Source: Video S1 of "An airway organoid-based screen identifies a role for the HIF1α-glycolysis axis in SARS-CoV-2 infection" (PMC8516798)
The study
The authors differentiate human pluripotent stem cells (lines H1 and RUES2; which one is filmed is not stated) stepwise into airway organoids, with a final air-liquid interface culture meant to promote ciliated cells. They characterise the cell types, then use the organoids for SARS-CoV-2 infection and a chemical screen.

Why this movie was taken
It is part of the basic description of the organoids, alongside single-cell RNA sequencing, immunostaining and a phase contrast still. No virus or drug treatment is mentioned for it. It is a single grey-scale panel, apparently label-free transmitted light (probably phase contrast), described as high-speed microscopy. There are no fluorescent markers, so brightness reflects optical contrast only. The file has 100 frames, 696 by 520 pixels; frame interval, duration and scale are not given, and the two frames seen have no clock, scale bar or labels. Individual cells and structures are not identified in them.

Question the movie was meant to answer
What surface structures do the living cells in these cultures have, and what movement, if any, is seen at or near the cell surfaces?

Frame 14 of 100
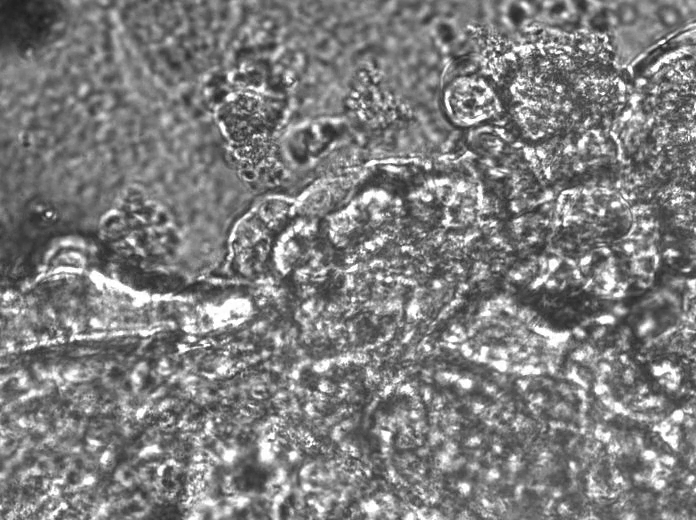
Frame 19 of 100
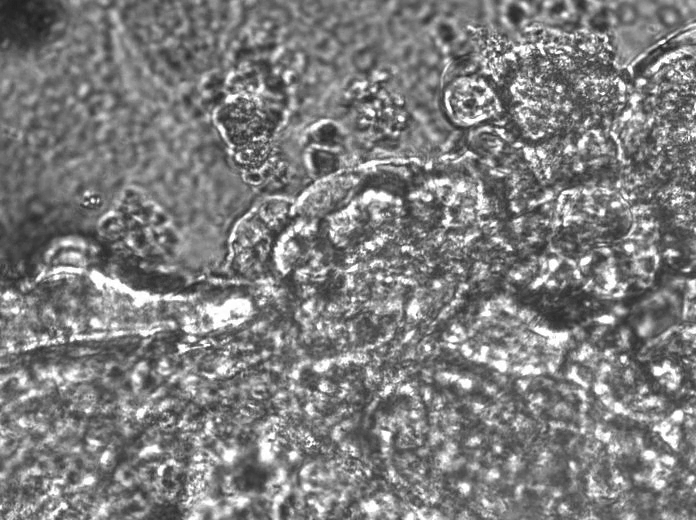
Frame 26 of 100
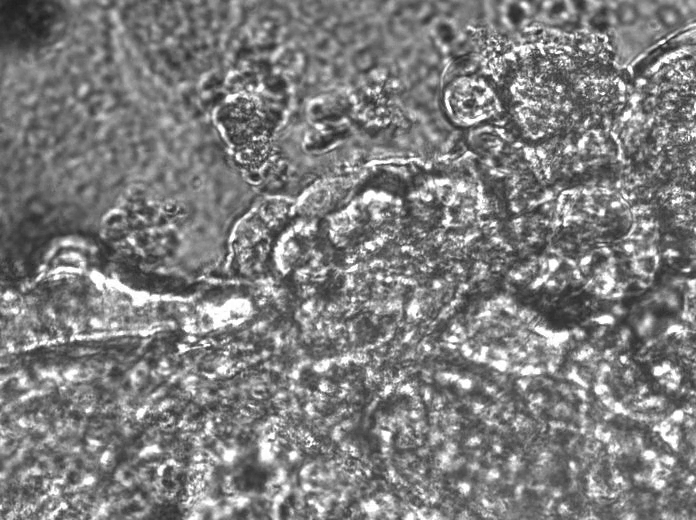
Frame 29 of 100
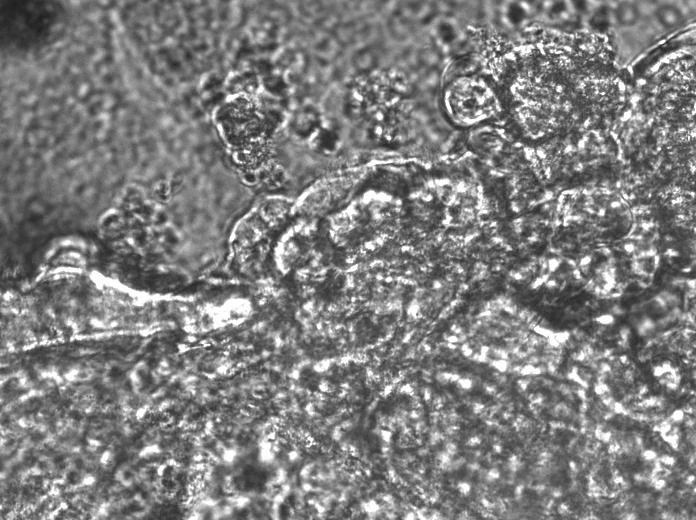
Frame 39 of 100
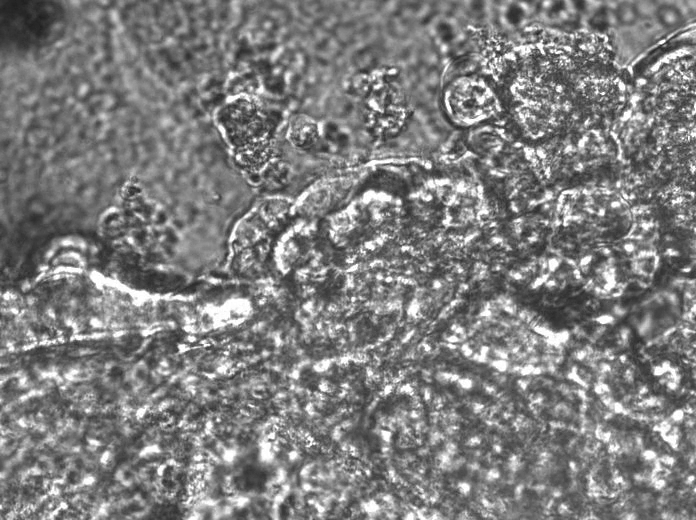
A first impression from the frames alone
Two hovering bodies turn in opposite senses, suggesting opposed surface flows beneath them. Seen: the dark body repeatedly swings its epithelium-facing side toward the crest, with compact views near frames 54, 67 and 80. The granular neighbour returns to a cap-and-stem form near frames 48, 66-68 and 85-87, with its epithelium-facing side moving the other way. Neither is carried off in 100 frames. Established: bodies in one uniform shear all turn in the same sense. Inference: cilia on the two sides of the crest may drive fluid toward each other, with outflow between, so patches may lack a shared polarity. This could trap material instead of clearing it. Gear-like coupling, mucus tethers or the bodies' own cilia are alternatives.

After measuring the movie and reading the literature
Two bodies above airway cells spin oppositely
Above one dome of living airway cells, two neighbouring clumps of loose material turn in opposite directions, but the movie does not show whether the cell surface beneath them really drives fluid in two opposing directions.

The interpretation's key test did not support it. If cilia on the two sides of the crest drive fluid together, body-free fluid left of the crest should move right along the wall. With body passages removed it did so in only 46 of 85 frame pairs just above the wall and 41 of 73 slightly higher, neither distinguishable from no bias. The test is weak: it also misses leftward flow on the right before frame 84. Opposed surface flow is therefore undecided, not disproved. 

The opposite turning itself is real, for one pair of bodies in one movie. Registration checked on a synthetic rotation gives clockwise turning of the granular body in 91 of 99 pairs and counterclockwise turning of the dark body in 89 of 99. Random pairs, neighbouring clumps and a static cell lack such a bias; plain background has a small one. Velocity maps show two opposite swirls with rising motion between. The reported range is too long: the dark body nearly stops at about frame 84 while its neighbour turns on. That stall, uncorrelated rates (r=-0.06) and recurrence of 13 versus 18 frames argue against gear-like coupling. 

The right side has moderate support for a surface-fed eddy. Two of two tracked specks fall along the granular body's outer flank to the dome; leftward signals then run along it, one to about x=362, though tracking is weak mid-way. Leftward bias is present on the dome face (52 of 82 pairs) and near the wall late (8 of 12), but not near the wall overall (37 of 86). That cilia visible on the crest cause it is inference; their orientation was not measured. 

On the left, rightward motion is carried mainly by the dark body and by a pale cell orbiting it. One late window favours rightward fluid (11 of 15), one early dome-face window favours leftward (27 of 38). A single leftward stream deflected upward could spin the dark body passively, and I rate this above opposed drives. Cilia on the bodies also remain possible; Figure 1E shows a loose ciliated cell. Retention of material by such flow is untested. 

The source paper uses the video only to show cilia; Figures 1 and S1 contain no flow data. Airway swirls of both senses are known from above. What remains is one side-on example of opposite turning over one dome, cause unproved. Bead tracking left of the crest and basal-foot staining would decide.

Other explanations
(a) One leftward ciliary drive plus a passive counter-eddy, about 40%, now as likely as or likelier than opposed drives. The leftward stream is turned up by the clump and bodies on the left, and the rising stream drags the dark body's right side up. For: rising gap motion; no body-free rightward flow overall on the left (46 of 85, 41 of 73); leftward bias on the left dome face early (27 of 38). Against: the dark body stalls at ~84 while the granular body turns on, though contact with the pale cell could brake it; 11 of 15 rightward in one late window. 
(b) Two opposed ciliary drives, about 25%: see best_explanation. 
(c) Cilia on the bodies themselves, about 20%. For: Figure 1E shows a loose ciliated cell; fringe-like texture on the granular edge in some frames. Against: specks outside the body circulate to the wall. Not excluded, especially for the dark body. 
(d) Direct gear-like coupling, about 5%. For: facing sides both move up. Against: rates uncorrelated (r=-0.06 over 84 pairs), recurrence 13 v 18 frames, one stalls without slowing the other. 
(e) Mucus tether: a strand-like link near frames 85-90 could explain hovering, not opposite senses. Untested. 
(f) Drift or display artefact, <3%: controls in checks. Aliasing cannot be formally excluded without the frame interval, but motion is followed in small steps (4-17 deg/frame).

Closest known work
Nearest: PMC5799192 (opened, passages): clockwise and counterclockwise swirls coexist in human bronchial cultures, set by local order of ciliary beat. Same: eddies of both senses over airway cilia without a common direction. Differs: swirls lie in the surface plane, seen from above; here the turning is seen side-on. Left as new: one side-on example of two loose bodies turning oppositely over one stem-cell-derived dome, without proof of opposed beating. 
PMC4720023 (opened, passages): hPSC-derived airway ciliated cells with incomplete unidirectional bead flow; no paired eddies in passages read. 
PMC7616087 (opened, passages): side-on active vortices at frog ciliated cells; no opposed pair or held bodies in passages read. 
PMC12779159 (opened, passages): simulations with particles temporarily trapped in swirls. 
PMC11870595 (opened): abstract describes a mosaic of ciliary microflows in mouse brain ventricles; no opposed-flow detail in passages returned. 
PMC12538740 (opened): iPSC airway cultures; particle tracking judged unsuitable. 
PMC11888266 (not opened, abstract): airway spheroids moved by outside cilia, relevant to rival (c).

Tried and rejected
Body-free near-wall flow test: no overall rightward bias on the left, and leftward bias on the right only late or on the dome face; many windows were tried without correction, so single positive windows are weak. Autocorrelation gives recurrence, not sense. PIV near static clumps locks to zero, so x=270-300 is unmeasured. Automatic tracking lost the second speck after about frame 98. Pale companion spin: none consistent (41/38). Gear coupling by rate correlation: none. Cilia on the granular body: sought, not settled. Reading angular speed as shear rate: rejected, because tumbling is partly out of plane.

